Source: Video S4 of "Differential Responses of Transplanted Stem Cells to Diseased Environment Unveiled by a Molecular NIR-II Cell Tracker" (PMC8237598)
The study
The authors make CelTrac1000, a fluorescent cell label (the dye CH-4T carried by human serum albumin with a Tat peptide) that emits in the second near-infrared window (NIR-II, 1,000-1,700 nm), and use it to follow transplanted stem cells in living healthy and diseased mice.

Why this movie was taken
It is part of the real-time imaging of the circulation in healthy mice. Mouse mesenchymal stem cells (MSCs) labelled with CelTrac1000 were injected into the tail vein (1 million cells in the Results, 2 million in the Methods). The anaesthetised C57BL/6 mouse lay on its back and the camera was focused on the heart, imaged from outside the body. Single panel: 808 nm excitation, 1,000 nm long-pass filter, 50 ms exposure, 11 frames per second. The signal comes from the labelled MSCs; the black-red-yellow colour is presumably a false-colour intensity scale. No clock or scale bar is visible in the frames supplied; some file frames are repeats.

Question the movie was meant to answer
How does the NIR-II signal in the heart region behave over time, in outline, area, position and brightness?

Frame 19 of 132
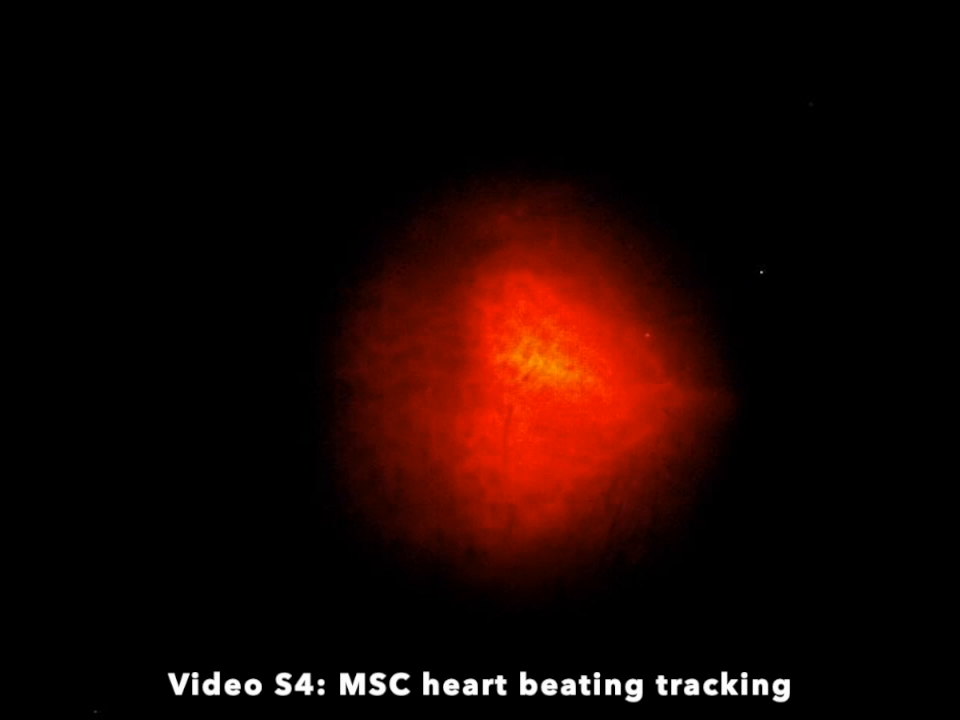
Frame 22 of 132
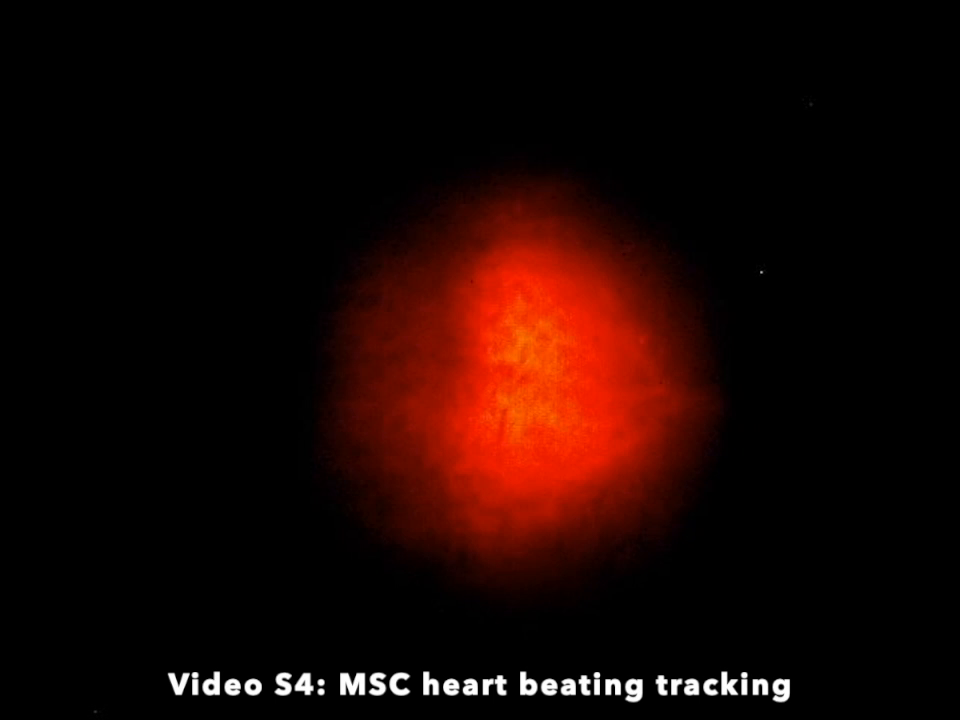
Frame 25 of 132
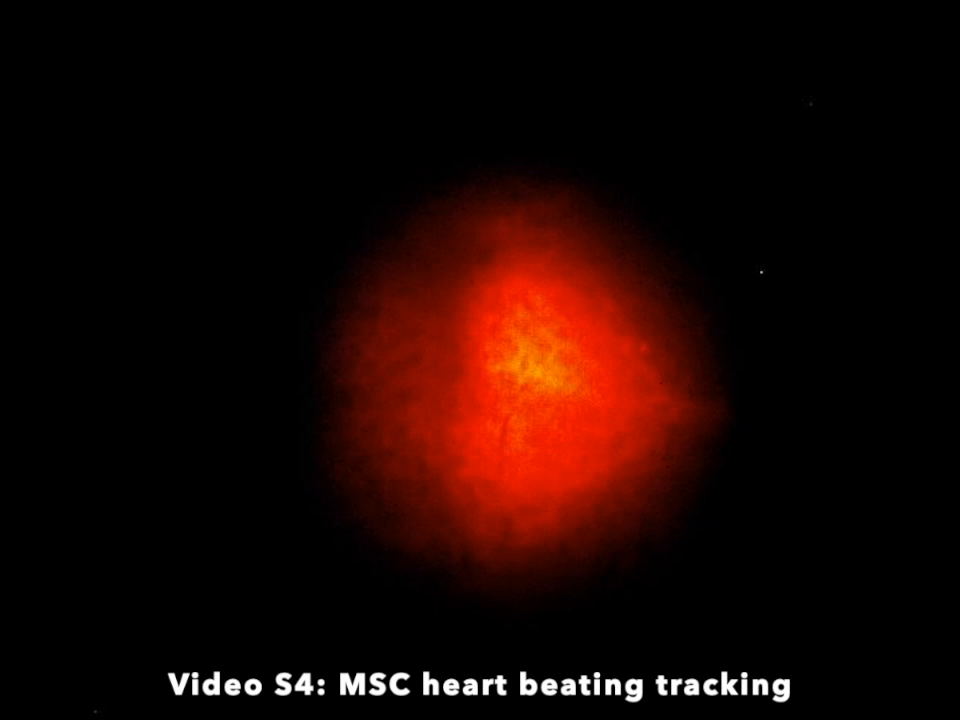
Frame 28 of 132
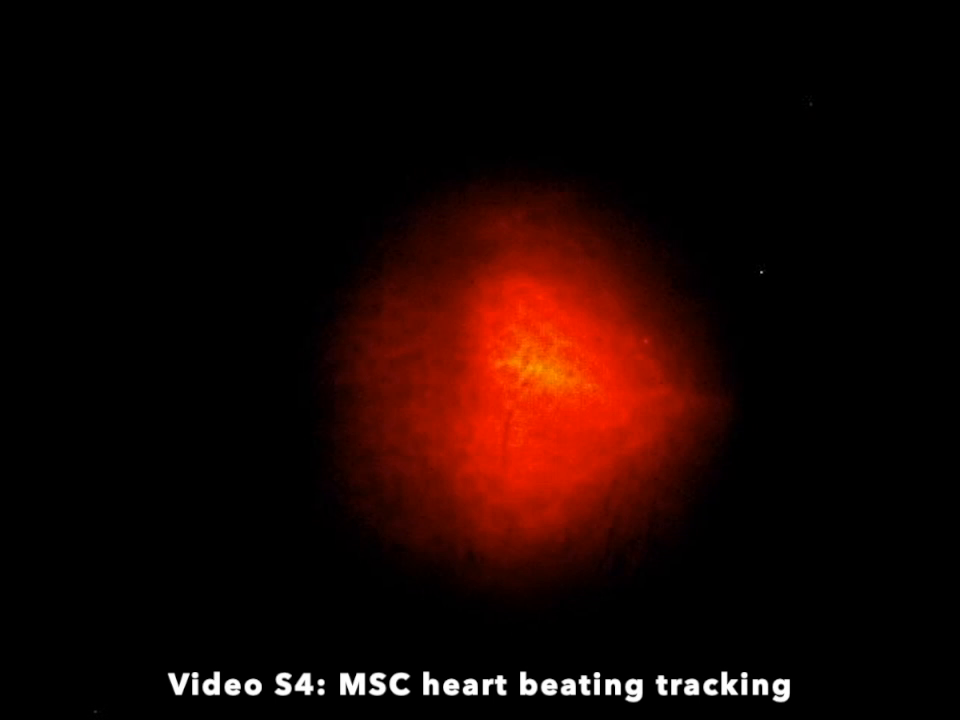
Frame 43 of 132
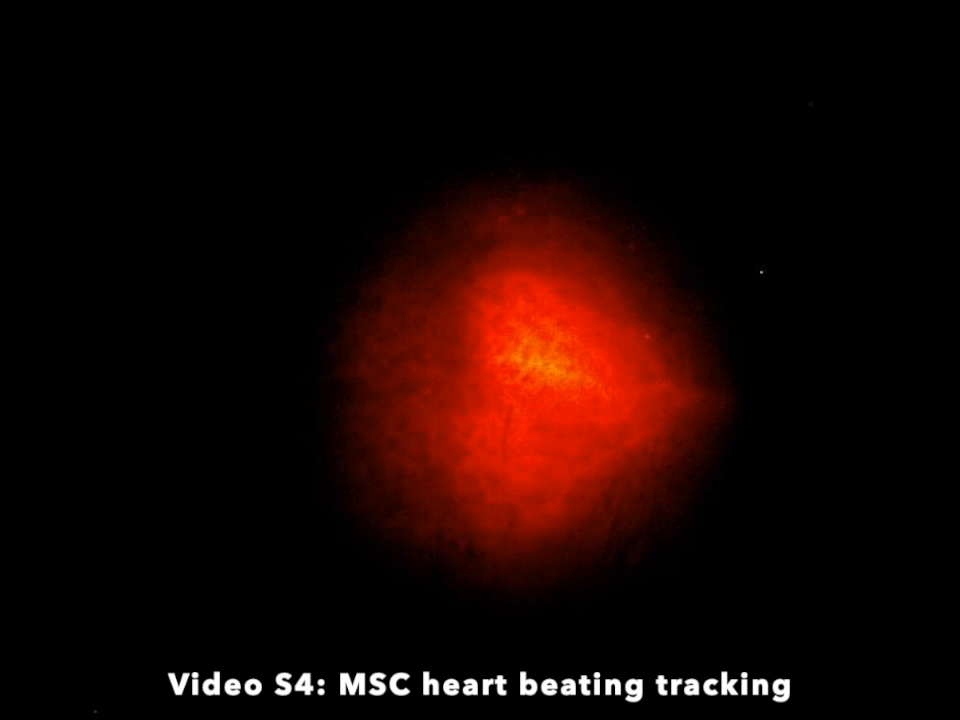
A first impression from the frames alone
The rhythm in a movie labelled 'heart beating' behaves like breathing. Frames: five brief excursions reach full form near frames 22, 46, 70, 97 and 121, separated by long pauses, and skin marks move with each one. If each exposure fills three file frames at 11 per second, the cycle is about 0.75 s, or about 80 per minute. Knowledge: this suits breathing under anaesthesia and is several times slower than a mouse heart. Inference: inspiration displaces the labelled tissue. Aliasing of a beat near 9.7 per second is possible by rate, but a 50 ms exposure should spread it over more exposures and should not move the skin this much. A user treating this signal as cardiac would measure respiration.

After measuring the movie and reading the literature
A 'heart beating' movie probably shows breathing
In this one mouse, the pulse that the paper presents as the heart filling and emptying comes only about 80 times a minute, as a brief twitch of the whole glowing area followed by a long rest, which fits breathing under anaesthesia much better than a heartbeat.

No ECG or respiratory trace exists for this movie, so its cause is inferred from timing and shape, in one mouse and five complete excursions.

Video S4 is offered as mouse mesenchymal stem cells revealing the heart's filling and emptying. The first reader thought its rhythm looked like breathing. The pixels support that.

The file holds 44 real exposures, each shown three times. The glow sits almost still, changes shape for one or two exposures, then settles back. Excursions recur every 8.16 exposures on average (range 7.7-8.6), or 77-81 per minute. In 5 of 5, the glow's centroid shifts left by 6-7 pixels, and the bright spot and apex move too, while a camera hot pixel stays put. Tissue is moving, not the picture. The marks do not always return to the same place between excursions, and that they lie on the skin is judged only from their sharpness.

A mouse heart under isoflurane beats 400-600 times a minute; such mice take snatched breaths of about 200 ms, typically 30-60 a minute. Ketamine/xylazine gives about 200 beats and 135 breaths. The movie matches a breath in duration and roughly in rate. The authors' breathing movie, S3, has the same brief expansion and long rest, though probably at a slower rate.

The serious rival is a heartbeat near 9.5 per second made to look slow by the camera. A 50 ms exposure would average almost half of each beat. Simulated beats of that kind stay above half height in 50-52% of exposures, with almost no second harmonic (0.01-0.10 of the first). The movie shows 18-25% and 0.58-0.74. With whole cycles held out, direct sampling predicts 84-93% of the variance and an aliased beat of similar size 59-73%. If the true motion were five times larger than displayed, the alias could come close (up to 80-87%), so it is unlikely, not excluded. A genuinely slow heart would imply a near-dying animal.

The paper plots this cycle. Fig. 3i-l labels one expanded frame 'diastole', seven frames 'systole' and the ninth 'diastole' at 760 ms, with area between 31 and 54 mm2. In the movie that change depends on threshold: 63-99% for the brightest zone, 2-4% for the whole glow. The Methods name no monitoring or anaesthetic.

The confound is well known: an earlier paper with the same dye read heartbeats from the leg artery at 50 frames per second and ruled out breathing, and a heart-imaging study discards breathing frames. What is new is only its likely occurrence in this figure. A ventilator pause with ECG would settle it.

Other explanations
1. Aliased heartbeat at 9.25-9.7 Hz (555-580/min), about 5%. The rate alone allows it. Test: a 50 ms exposure averages 46-48% of each beat. Positive control: simulated aliased beats of three shapes all give a broad plateau, above half height in 50-52% of exposures, with second harmonic/first 0.01-0.10. The movie gives 18-25% and 0.58-0.74. 
Fits with whole cycles held out: direct sampling R2 0.84-0.93; alias 0.59-0.73 when the true motion is held to 1.3 times the displayed range. The same alias model fits the simulated beats at 0.93-0.99, so it can find one. 
Against my reading: if the true motion may be 5 times the displayed range, the alias reaches 0.80-0.87 at 10.53 fps (0.66-0.75 at 11 fps), only slightly below direct sampling, so fitting alone does not exclude it. The earlier 0.98-1.00 for direct sampling came from a model with more parameters than exposures and should not be used. The test takes the stated 50 ms as true and treats display brightness and outline as roughly linear.
2. A true slow heartbeat at about 80/min, about 2-3%. It lies below even 200/min and would imply a dying animal; the contracted state would fill about 6 of 8 exposures.
3. Camera, stage or display artefact, under 1%: hot pixel fixed, regions move differently.
4. Breathing with a hidden small beat: compatible with the main reading. Nothing above about 4% of the excursion is seen in the rests, but each rest has only 4-6 exposures.

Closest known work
PMC8237598 (opened, source): same cycle, labelled diastole/systole; differs in interpretation. 
PMC5454457 (opened; nearest in method): same dye CH-4T in mice, 50 fps with ~1.5-2 ms exposures; cardiac cycles read from the femoral artery, leg and chest taped, breathing artefacts explicitly excluded. It shows the confound was known; it does not analyse a chest movie like this one. 
PMC6154312 (opened; nearest in physiology): ~200 ms snatched breaths at 30-60/min, heart 400-600/min; MRI, no NIR-II. 
PMC10911610 (opened): piezo recordings of anaesthetised mice, smaller heart fluctuations between larger breathing peaks. 
PMC12660765 (opened): mouse heart imaging at 200 Hz, discarding frames with breathing motion. 
PMC10232761 and PMC9636246 (opened): no matching passages. 
Left as new: only the re-reading of this one movie and Fig. 3i-l. Seven searches found no paper that makes it.

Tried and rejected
A first 'spot' tracker locked onto the hot pixel at (761, 269); kept as the stationary control, and the true spot re-tracked at (647, 335). Finding the dark line by its minimum jumped between features; patch registration used instead. The first waveform fits had too many free parameters; replaced by held-out fits with a simulated positive control. A second rhythm in the rests: none above about 4%, but too few exposures to exclude a weak one. S2 liver position as a breathing trace: too noisy and edited. S1 as a breathing rate: too few jumps, and the animal or operator moves. S3's slow-motion part is the same 7 exposures looped (differences 0.20-0.26 against 7.8 between phases), so it is not independent evidence of regularity.

